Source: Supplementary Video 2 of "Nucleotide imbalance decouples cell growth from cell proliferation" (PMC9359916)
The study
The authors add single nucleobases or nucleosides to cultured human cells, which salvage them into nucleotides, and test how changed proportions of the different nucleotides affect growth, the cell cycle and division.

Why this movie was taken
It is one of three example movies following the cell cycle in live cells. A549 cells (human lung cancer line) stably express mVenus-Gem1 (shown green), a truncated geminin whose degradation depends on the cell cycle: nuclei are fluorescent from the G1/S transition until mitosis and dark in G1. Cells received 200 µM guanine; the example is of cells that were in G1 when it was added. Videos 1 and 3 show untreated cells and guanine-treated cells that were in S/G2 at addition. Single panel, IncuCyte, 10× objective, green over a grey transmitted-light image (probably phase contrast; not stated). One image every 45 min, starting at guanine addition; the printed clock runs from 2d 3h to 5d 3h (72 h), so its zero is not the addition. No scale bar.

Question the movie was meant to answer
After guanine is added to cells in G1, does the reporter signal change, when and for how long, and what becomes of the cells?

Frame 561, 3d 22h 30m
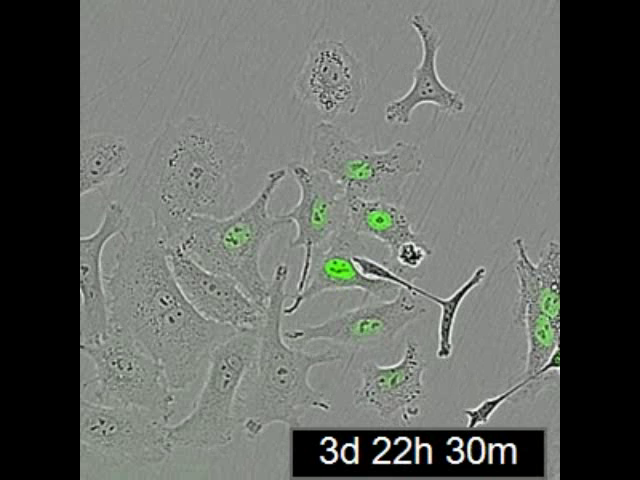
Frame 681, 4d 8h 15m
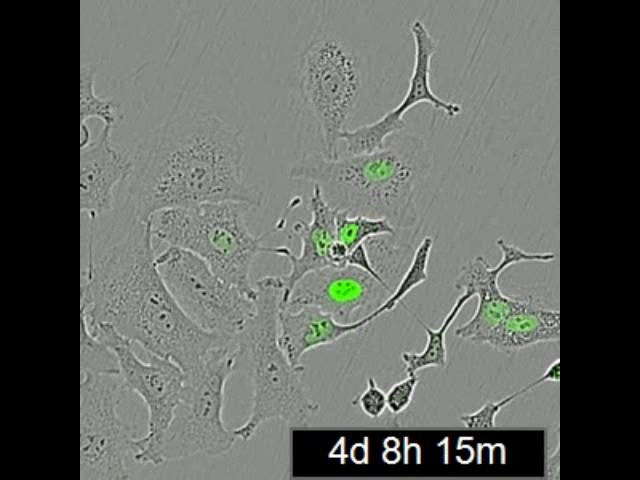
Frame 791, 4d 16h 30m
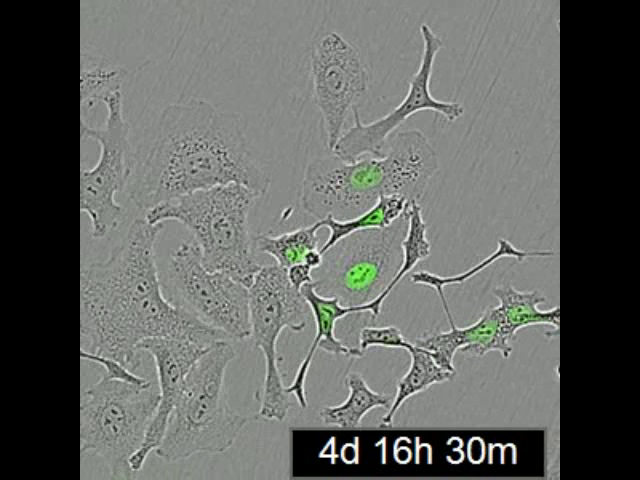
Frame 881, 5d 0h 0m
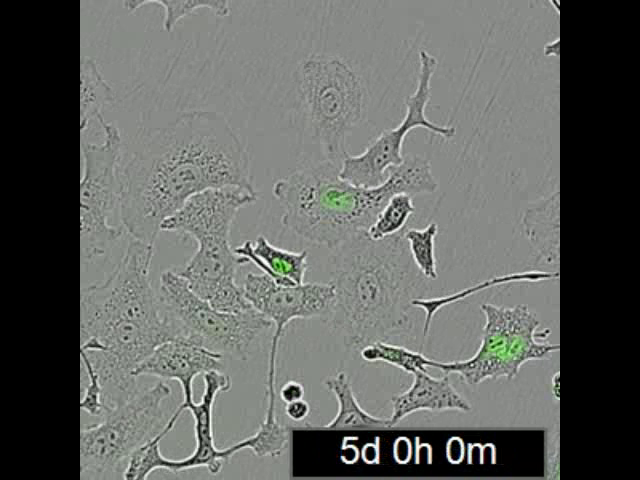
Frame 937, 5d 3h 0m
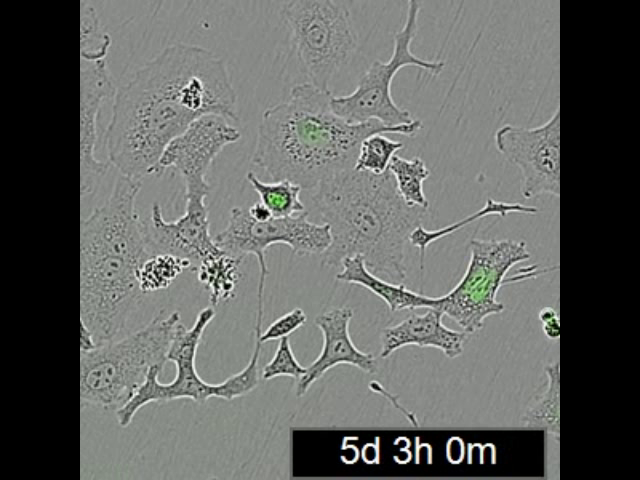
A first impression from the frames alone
Central cell destroys its geminin reporter without mitosis, slowly at first and then fast. Seen: after about 52 h positive, the signal falls by roughly a third by 4d 16h 30m. It then collapses between 4d 17h 15m and 4d 18h 45m and is dark by 4d 19h 30m. The cell stays flat, with one nucleus and visible nucleoli, while neighbours keep their signal. Established: APC/C-Cdh1 destroys geminin and can be reactivated in G2 through p53-p21. Inference: a slow start followed by rapid collapse looks like a feedback switch back to a G1-like state with replicated or partly replicated DNA. A purine imbalance would then convert a reversible delay into cycle exit.

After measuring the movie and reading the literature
Guanine-stalled cells lose S/G2 marker without dividing
In two movies, 4 of 13 lung cancer cells held up by excess guanine lost the fluorescent marker of DNA copying over several hours while lying flat, with no division seen, which resembles a known skipping of mitosis under replication stress, although the cause was not tested here.

These movies cannot show DNA content, p21, APC/C activity or a stable fluorescent control, so the mechanism below is inferred.

Excess guanine unbalances nucleotide pools, and A549 cells enter S phase and stall. Their reporter, mVenus-Gem1, should stay on until mitosis. In the central cell it does not. Green from about 10-12 h, its nucleus fades from 190 at 55.5 h to 4 at 62.25 h. The cell stays flat and attached, with one nucleus and nucleoli; no rounding or daughters appear. Background is constant and two neighbours hold or rise; two others also decline, one modestly and one while shrivelling. The claimed slow-then-fast shape is not established: up to 40% of nuclear pixels are near saturation beforehand.

In the two guanine movies, 4 of 13 counted cells lose the reporter this way: 2 of 9 in the main movie, including a dim left cell fading slowly with an unclear later fate, and 2 of 4 daughters in Video 3. In untreated Video 1, about 23 of 28 green-track ends are mitotic, five unresolved and none a clear flat loss. Untreated cells never stay green for two days, so stalling and guanine cannot be separated. One apparent repeat was an artefact: the whole green field dropped in Video 3 just before two cells divided.

The best explanation is exit from S/G2 without mitosis through APC/C-Cdh1, perhaps by p53-p21. Replication-stressed U2OS and RPE1 cells do this with the same kind of reporter, and such loss takes over 4 h instead of 30 min. Guanine raises p21, but clearly only at 72-96 h, whereas the losses fall at 54-66 h. Bulk DNA content does not show most cells reaching 4N, so exit from G2 is unproven. A cell-specific fall in reporter synthesis remains the main rival, although a YFP reporter keeps accumulating in guanine.

The paper plots S/G2 duration and fates but has no class or trace for this event, and scored cells by morphology. Some 'stuck in S/G2' cells may have left that phase; the movies cannot decide it.

The finding is real in 4 of 13 cells, in a new setting for a known kind of behaviour. The next test is DNA content, p21 and a second sensor in the same cells.

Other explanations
1. Cell-specific fall in reporter synthesis, or transgene silencing, with ordinary turnover (about 17%). For: the left cell fades over many hours and the kinetics are unreadable. Against: YFP keeps accumulating in the population. Decisive test, a stable fluorescent protein in the same cell, cannot be run.
2. Missed mitosis or slippage between images (3%). For: one image per 45 min. Against: one flat nucleus before and after, and a loss spread over about 8 images.
3. Display, focus, exposure or bleaching (3%). For: a common-mode drop does occur in Video 3, and two main-movie neighbours fall at this time. Against: two others hold or rise and background is constant.
4. Nuclear leak diluting the reporter below the display floor (4%). For: dilute cytoplasmic signal would be invisible here. Against: the fall takes hours, and the ring around the nucleus reads 1-5 without rising.
5. Dying cell (3% for the central cell). For: the upper-middle neighbour fades as it shrivels. Against: the central cell stays flat and attached for the last 9-10 h. Not excluded for the left cell, whose later fate is unclear.

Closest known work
Nearest opened: PMC7619399 (keyword passages). Cyclin E or aphidicolin replication stress makes U2OS cells, and aphidicolin RPE1 cells, degrade mVenus-Gem without mitosis, through checkpoint arrest, p53-p21 and APC/C-Cdh1. Same: reporter, slow loss, replication stress, no mitosis. Differs: not a salvaged nucleobase, other cell lines, and Cdt1, H2B and DNA measurements that prove the state. Left as new here: only the setting, 200 uM guanine in A549.
PMC12316910 (keyword passages): after G2 DNA damage in RPE1 FUCCI cells, p21 rises, then geminin is lost over more than 4 h against 30 min in mitosis. Same: slow loss. Differs: DNA breaks, cell line.
PMC8922273 (keyword passages): CDK4/6-inhibited RPE1 cells meet replication stress after release and leave the cycle in a p53-dependent way (abstract). The passages read do not detail the geminin loss.
PMC5418196 (abstract only): p21 and APC/C-Cdh1-driven G2 exit after DNA damage.
PMC12871375 (abstract only): high p21 drives G2 exit and endocycling.
Four targeted searches found no report for guanine or another single nucleobase.

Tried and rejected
Rejected: two Video 3 cells that darken before dividing (frames 121-141), because the whole green field drops. Rejected: fading of the shrivelling upper-middle cell in the main movie. Not used: a half-life or 'slow then fast' fit, because of saturation and floor. The left-hand cell failed the first tracker and was recovered with a wider search and lower threshold. In that same run the 'leftmid' and early 'top' tracks jumped between neighbouring nuclei and were discarded; the a check tracks are used for those cells. First trackers lost nuclei at stage jumps. Untreated endings and the 13-cell denominator were counted by eye.

